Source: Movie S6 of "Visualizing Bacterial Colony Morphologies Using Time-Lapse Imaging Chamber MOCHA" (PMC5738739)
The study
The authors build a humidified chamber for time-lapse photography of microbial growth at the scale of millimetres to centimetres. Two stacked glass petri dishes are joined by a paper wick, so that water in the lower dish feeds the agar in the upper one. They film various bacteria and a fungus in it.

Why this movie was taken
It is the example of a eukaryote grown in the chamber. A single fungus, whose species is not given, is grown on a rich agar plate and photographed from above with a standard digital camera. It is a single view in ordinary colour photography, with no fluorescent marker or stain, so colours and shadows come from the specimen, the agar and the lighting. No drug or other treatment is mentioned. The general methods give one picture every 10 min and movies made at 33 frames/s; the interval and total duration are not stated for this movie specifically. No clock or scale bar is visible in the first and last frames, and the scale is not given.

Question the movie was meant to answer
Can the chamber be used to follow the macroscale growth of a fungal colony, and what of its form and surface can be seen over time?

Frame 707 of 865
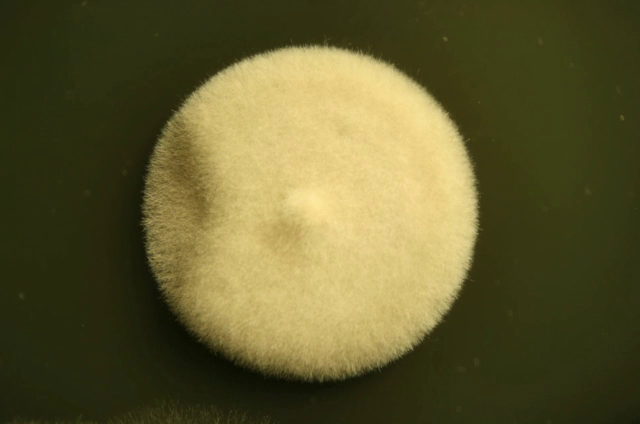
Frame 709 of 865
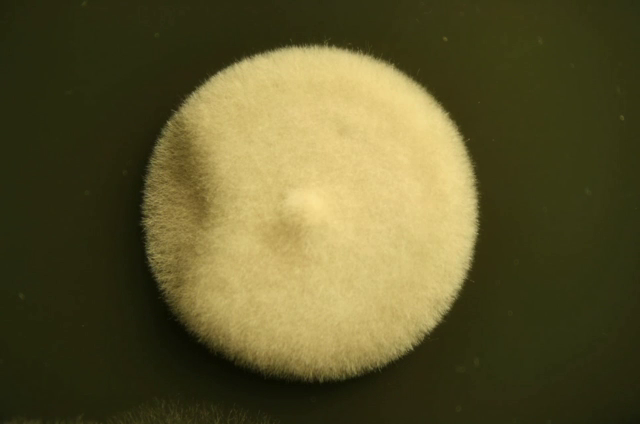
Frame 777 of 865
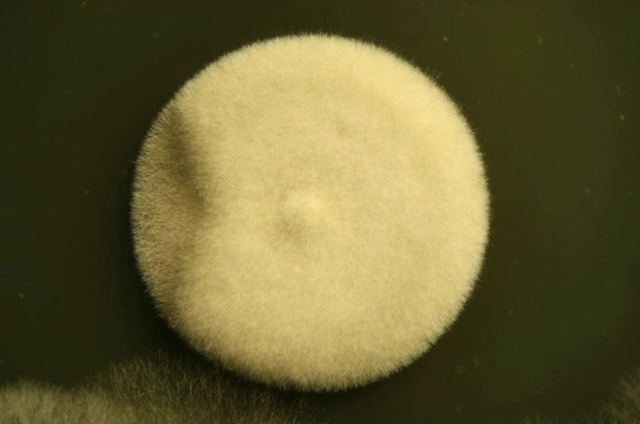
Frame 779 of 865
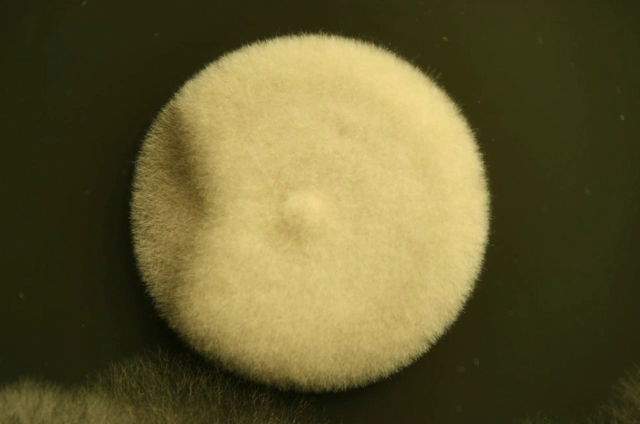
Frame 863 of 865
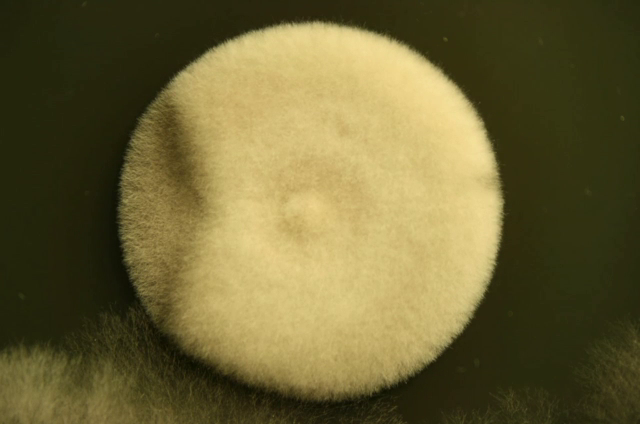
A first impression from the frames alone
A second, faster and looser mycelium invades a plate described as carrying a single fungus. Frames: a sparse fringe of long threads enters around frame 680-692 and reaches or overhangs the main margin by about 777. More fringes enter on the far side (about 741-766) and below (about 815-840). Its front moves several times faster than the main margin, and its texture is unlike the dense pale felt. The background mentions only one fungus. Inference: a contaminant of another species, perhaps running round the dish edge or wick, or an alternative growth form of the same fungus. If it is a contaminant, the later part of the movie is an unplanned confrontation assay.

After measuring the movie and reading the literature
Probable stray mould enters a single-fungus plate
Late in a film meant to show one fungus, a looser thread-like growth comes in from outside the picture and spreads about two to five times faster than the filmed colony; it is most likely an ordinary plate contaminant, though nobody has identified it.

What cannot be tested comes first. Nothing here identifies the second growth: there is no sequence, no subculture and no view of the dish edge. This is one plate in one movie.

The film is presented as one fungus growing alone. For about 680 of 865 frames it shows a compact, pale felt spreading as a near-perfect disc. Then a second mycelium enters. A texture detector reads nothing in 8 of 8 bottom-edge bands from frame 601 to 681, then finds threads in all eight, from about frame 687 in the lower left and 740 at the lower right. It comes in across bare agar from outside the picture, not from the visible colony. The first reader's core observation is confirmed.

Measured along its own normal, its front moves at median 0.32 to 0.77 px per frame in five regions, against 0.15-0.16 for the undisturbed main margin by the same method: faster in 5 of 5, by about two to five times. The main colony's own best rate from frame 81 on was 0.22. 'Several times faster' therefore holds for most of the front, but not the slowest lobe. Part of the fringe is loose, branching threads; another part thickens into a mat. It reaches the shadow beside the main colony but does not visibly climb onto it by the last frame.

The likeliest explanation, at about 80%, is an ordinary mould contaminant. The paper names random, usually fungal, contamination as a limitation of this chamber after one or two weeks; on the Fig. 2f clock this one appears at about 5.6 days, slightly early (inferred). Of five other movies opened, one (S1) shows a fuzzy mould-like colony at the rim and two show ambiguous growths; none shows the same fringe. Satellite colonies of the same fungus remain possible. The last panel of Fig. 2f shows the fringe, uncommented, while the text says 'a single fungus'.

Is it an accidental confrontation assay? The two growths do come together, but the test for a response was inconclusive: any slowing of the main margin is small, threshold-dependent, and in a sector already slower and shaded before contact. Planned pairings of fungi are well documented (PMC8654418).

What is left is a caution: the last 180 or so frames of S6, and the final panel of Fig. 2f, should not be assumed to show a pure culture. Biologically this is ordinary.

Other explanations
1. Same fungus, satellite colonies from its own spores or inoculum splash (about 12%). For: the main margin is hairy too, the denser lobe becomes a felt, and the slowest lobe is not far above the main colony's best rate. Against: 4 of 5 regions run at 0.53-0.77 px/frame, while the main colony never exceeded 0.22, even when small, and it was a compact ball then.
2. Same fungus in a fast exploratory form that left unseen by the wick, rim or agar (about 4%). For: cannot be excluded. Against: the visible ground between is bare until contact, and the main margin is even in the visible directions.
3. A planned second inoculum outside the field (about 4%). Against: the text says 'a single fungus'.
4. Imaging or encoding artefact: excluded; threads persist and extend over nearly 200 frames.

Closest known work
Nearest opened paper: PMC5738739 (source). Same: says fungal contamination is a known fault of the chamber, and Fig. 2f shows this fringe. Differs: does not connect the two. What is left as new is only a note on this plate: the fringe in S6 and Fig. 2f is not the filmed colony's own margin, with its entry times and speeds.
PMC8654418 (opened, passages; dual culture of 14 fungi): same kind - colonies meeting on agar intermingle, replace one another or deadlock, including replacement after rapid growth by one partner. Differs: planned pairs; our contact outcome is undetermined.
PMC6389630 (opened, search words matched nothing; abstract only): planned fungal co-culture.
PMC11431082 and PMC8221429 (abstract only, not opened): contaminating moulds on a Penicillium camemberti culture; planned fungus-fungus co-culture.

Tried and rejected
Confrontation effect on the main colony: came out inconclusive. A steepest-edge tracker suggested the margin almost stopped at 80-90 degrees; half-level trackers suggested slowing at about 105-140 degrees. With fixed thresholds, late/early speed ratios at 100-120 degrees were 0.66-0.79 against 0.74-0.87 at the control angles 0, 30, 225, 270 and 315. Neighbouring angles were erratic (130: 0.74-0.96; 150: 0.38-0.99), and this sector was slower before the fringe arrived and lies in shadow. No inhibition is claimed, and none is excluded.
Failed tracks discarded: 40-85 and 140 degrees in a check; the first area segmentation failed at frames 1 and 41.
Vertical front speeds were replaced by front-normal speeds, which lowered the ratio from 3-6 to 2-5.
Colour as a species test: the fringe is slightly yellower, but lighting and shade differ; not used.
Barrage: the dark gap at the margin is a shadow present before contact.
S7: I first wrote that it showed no mould; a feathery tuft there is ambiguous.

